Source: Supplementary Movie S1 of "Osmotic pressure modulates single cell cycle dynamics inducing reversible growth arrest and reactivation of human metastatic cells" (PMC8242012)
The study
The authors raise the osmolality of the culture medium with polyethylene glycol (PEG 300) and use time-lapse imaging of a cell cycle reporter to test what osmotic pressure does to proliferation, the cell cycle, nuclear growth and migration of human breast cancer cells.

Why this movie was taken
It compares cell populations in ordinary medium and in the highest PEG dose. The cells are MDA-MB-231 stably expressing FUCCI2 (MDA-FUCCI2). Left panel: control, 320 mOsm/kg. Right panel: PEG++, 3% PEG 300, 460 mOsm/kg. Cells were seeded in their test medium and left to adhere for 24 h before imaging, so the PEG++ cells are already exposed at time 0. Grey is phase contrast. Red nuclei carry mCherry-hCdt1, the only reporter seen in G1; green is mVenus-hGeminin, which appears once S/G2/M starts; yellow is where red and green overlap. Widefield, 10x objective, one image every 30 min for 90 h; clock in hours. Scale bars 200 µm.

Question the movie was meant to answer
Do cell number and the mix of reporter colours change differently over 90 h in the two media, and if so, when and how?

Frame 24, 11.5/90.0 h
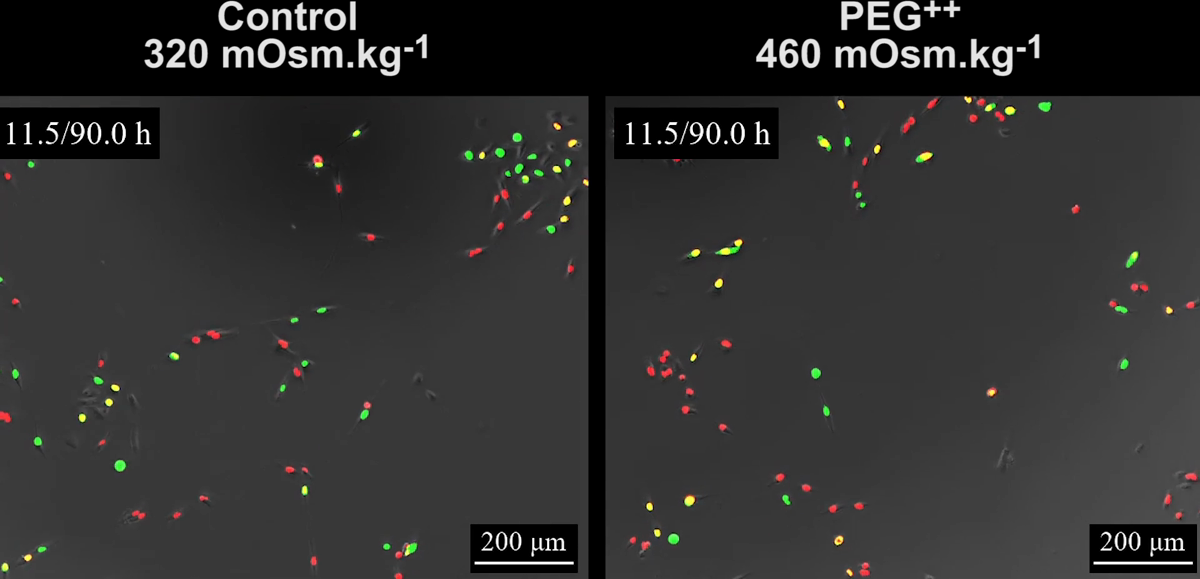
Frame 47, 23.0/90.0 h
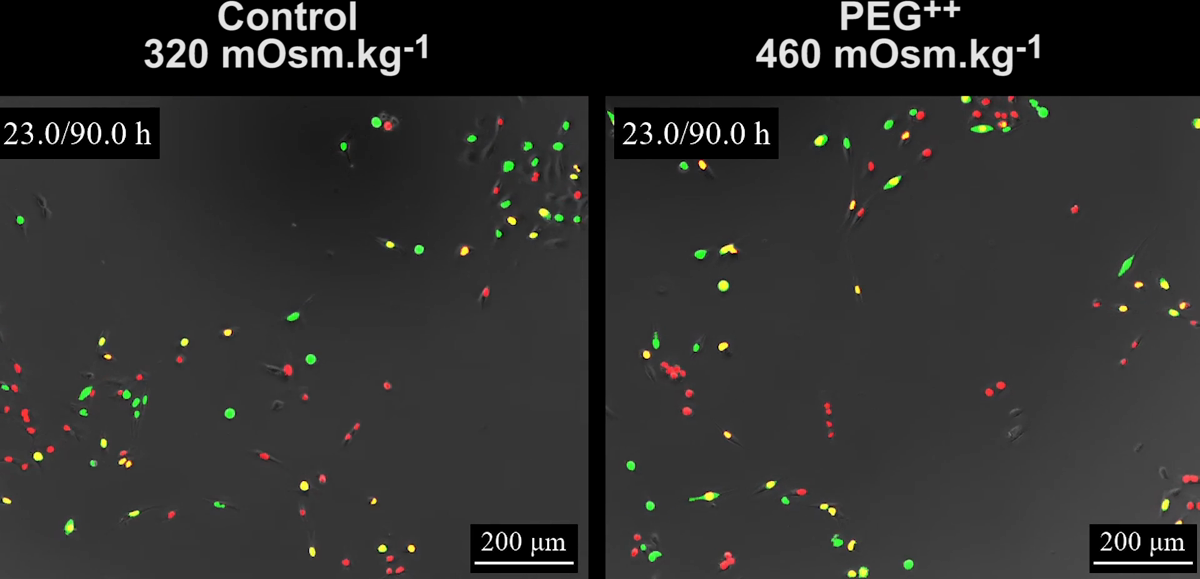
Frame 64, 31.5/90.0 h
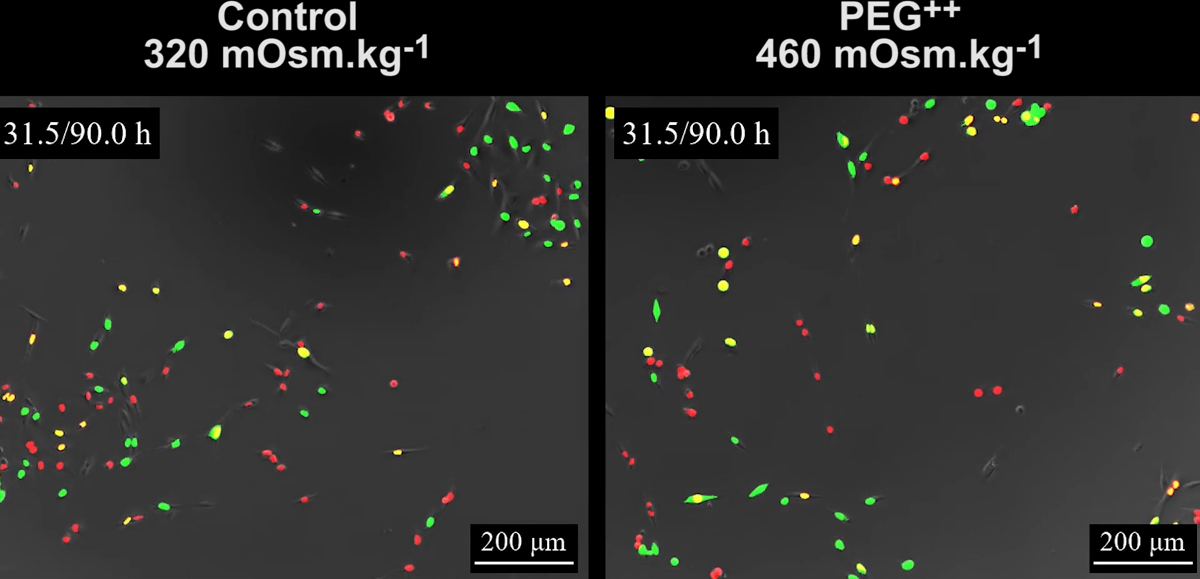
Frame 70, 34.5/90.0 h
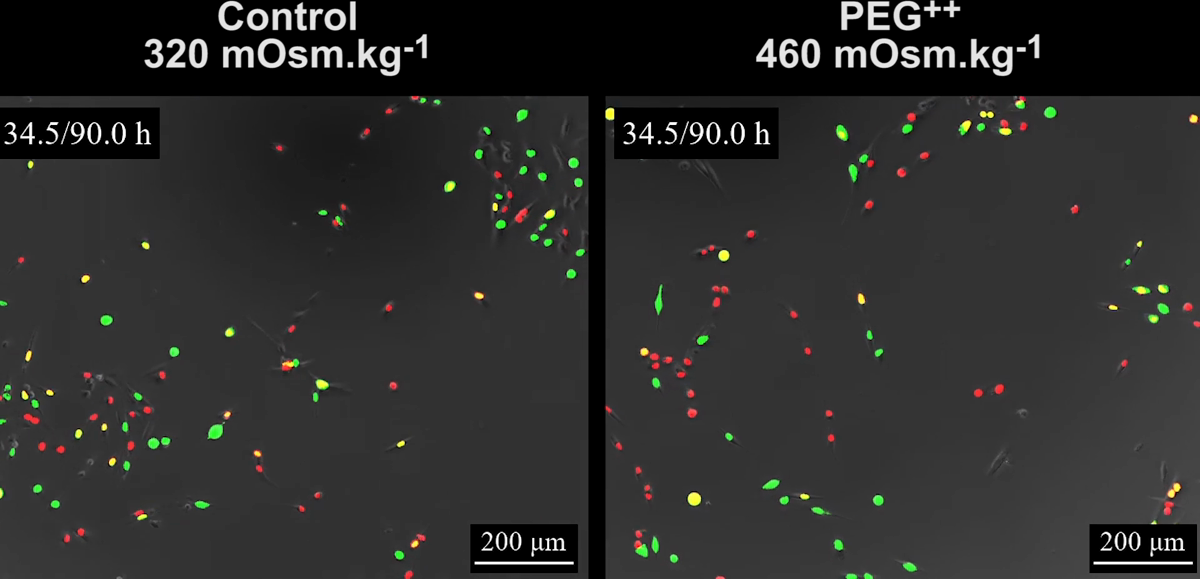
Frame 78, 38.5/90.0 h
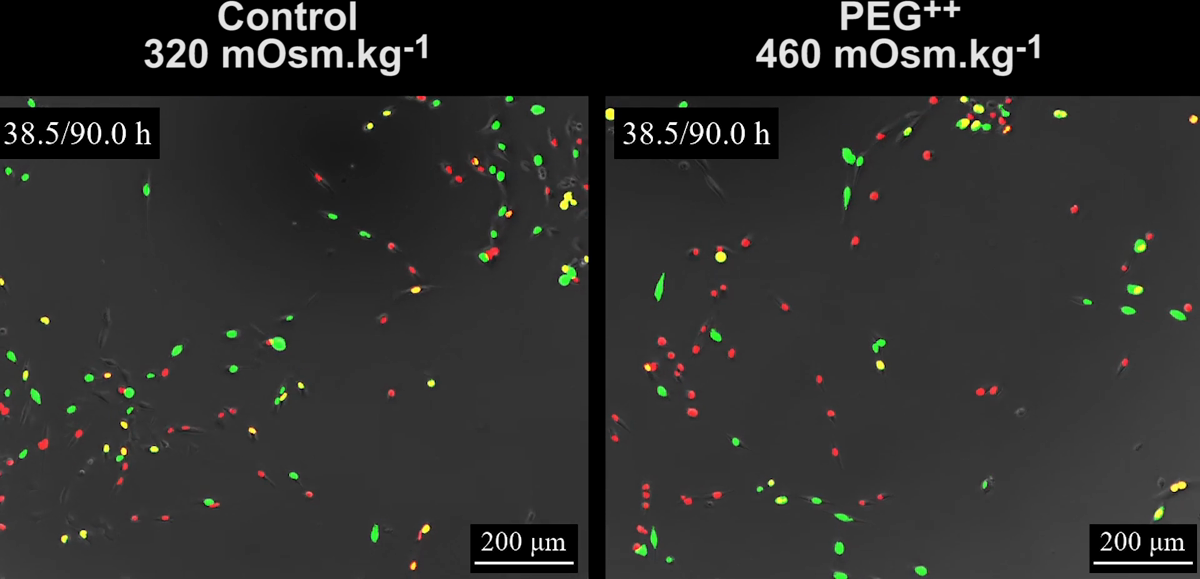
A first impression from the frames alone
Both daughters of a long-rounded mother stay out of productive cycling for about 80 h. Seen: the mother is round and double-positive from the first frame until it splits at about 8 h. Its two daughters then stay near the birth site and end the movie hCdt1-only, apart from one transient geminin episode reported separately. Established: an overlong mitosis can arrest both daughters through a 53BP1-USP28-p53 'stopwatch', but MDA-MB-231 carries mutant p53. Inference: sister concordance suggests a state inherited from the mother, either through a p53-independent stopwatch or through inherited osmotic damage. The mother may instead simply have been poorly spread for those 8 h.

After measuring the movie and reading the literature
Two arrested sister cells, already in authors' movie
In high-osmolality medium one breast cancer cell stayed round for at least 8 hours and divided, and neither daughter divided in the next 82 hours; but most cells in this medium fail to divide again, the authors show this same pair in another movie, and one pair cannot show that the long division caused the arrest.

What is missing comes first. The claim needs a comparison of rounding time with daughter fate across many mothers, and a measure of sister correlation. I could assign both daughters for only two PEG++ mothers, so cause is untested.

The event is real: 1 mother, 2 of 2 daughters. An isolated PEG++ cell is round at the first frame, blebs, and splits at 8.0 h. Its daughters stay close together to the end. One carries geminin signal until frame 40; from frame 41 to 180, checked in every frame, neither does. They touch often, so individual identities may swap, but the pair is isolated.

The authors selected this same pair. The PEG++ half of Movie S3 starts at its division and follows one daughter for 82.5 h, the sister beside it; geometry and neighbours match Movie S1. S3 confirms the fading early green in one sister and shows the dividing mother as plain green, so 'double-positive' depends on display.

The arrest is the paper's main result: 61.7% of tracked PEG++ daughters never left G1 and 25% divided. With independent sisters, 38% of pairs would both stay in G1 and 56% would both fail to divide. One concordant pair is no evidence for inheritance.

Does long rounding matter? A second PEG++ mother was round for only 5 frames, and its two daughters also stayed hCdt1-only for 44 h, followed by eye. That speaks against a special role for the 8 h, though 2-3 h could still exceed a timer's threshold. Round phases look longer in PEG++ than control: 2/10 against 0/41 at 10 frames or more with a strict detector, 7/27 against 3/68 with a loose one that includes false events. The strict detector missed this mother. I treat the lengthening as suggestive, and limited to one well per condition.

Mechanism is untested. The known stopwatch acts through p53; these cells are p53 mutant. Inherited p21 is known in glucose-starved cells and p21 is raised in PEG++, but inheritance was not measured. About 85% of PEG++ cells remain Ki67-positive, so hCdt1-only should not be equated with quiescence.

Conclusion: observation confirmed, causal reading undecidable from one pair, with the one comparison available going against it. The arrest and the pair are in the source paper; the mother-daughter link is an idea, not a finding. Tracking many mothers with a chromatin marker would settle it.

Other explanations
1. Mitotic-duration memory, p53-independent (about 7%). For: long round phases look commoner in PEG++ (>=10 frames in 2/10 PEG++ v 0/41 control, median 5.5 v 2). Against: in the looser detector control also had 3/68 at >=10 frames (7/27 in PEG++), medians 1.5 v 4, with false events in both; cells are p53 mutant, and the 53BP1-USP28 route acts through p53; the shorter-rounding mother also gave red sisters.
2. Damage or CDK inhibitor inherited from the stressed mother (about 16%). For: p21-positive fraction rises from about 30% to 66% in PEG++; inherited p21 drives daughter quiescence in glucose-starved RPE1. Against: that acts through p53-p21; no live p21 here, and staining is at 90 h in fixed cells. Ki67 stays positive in about 85% of PEG++ cells, so red-only nuclei need not be quiescent.
3. Wrong pair or artefact (about 2%). Against: isolation, and S3.
Separate issue: part of the 8 h may be poor attachment, not mitosis. Unresolved.

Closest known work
Nearest: PMC8242012 (source, opened): same cells, same arrest, same pair in Movie S3. Left as new: only the untested idea that the mother's rounding time sets both daughters' fate.
PMC4946878 (opened, passages): prolonged mitosis triggers 53BP1-USP28-p53-p21 arrest in RPE1; same idea, but p53-dependent and no osmotic stress.
PMC10359942 (opened, passages): glucose-limited mothers pass p21 to quiescent daughters; RPE1, p53-p21, different stress.
PMC12550545 (opened, passages): review of mitotic duration and fate; its references include Uetake and Sluder 2010 and Mikule 2007 (p38-p53-p21).
PMC11821534 (abstract only): MDM2 timer.
PMC2946429 (Uetake and Sluder): not available.

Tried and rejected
Automatic division detection: the strict rule found 10 PEG++ events and missed the target mother; the loose rule included moving green cells that did not divide. Durations are indicative only.
Automatic tracking of the comparison daughters failed: both tracks collapsed onto neighbouring cells. They were followed by eye instead, nearly frame by frame over frames 100-108 and at wider gaps elsewhere, so a swap with another red cell in the gaps is possible though unlikely.
Daughters of mothers at (725,286) and (719,254) could not be assigned (neighbours cross; one division gives more than two pieces), nor those of early divisions at (1173,480) and (665,365).
Dropped: three-way division of the target (two nuclei at frame 20); strong hCdt1 in the mother (plain green in S3).

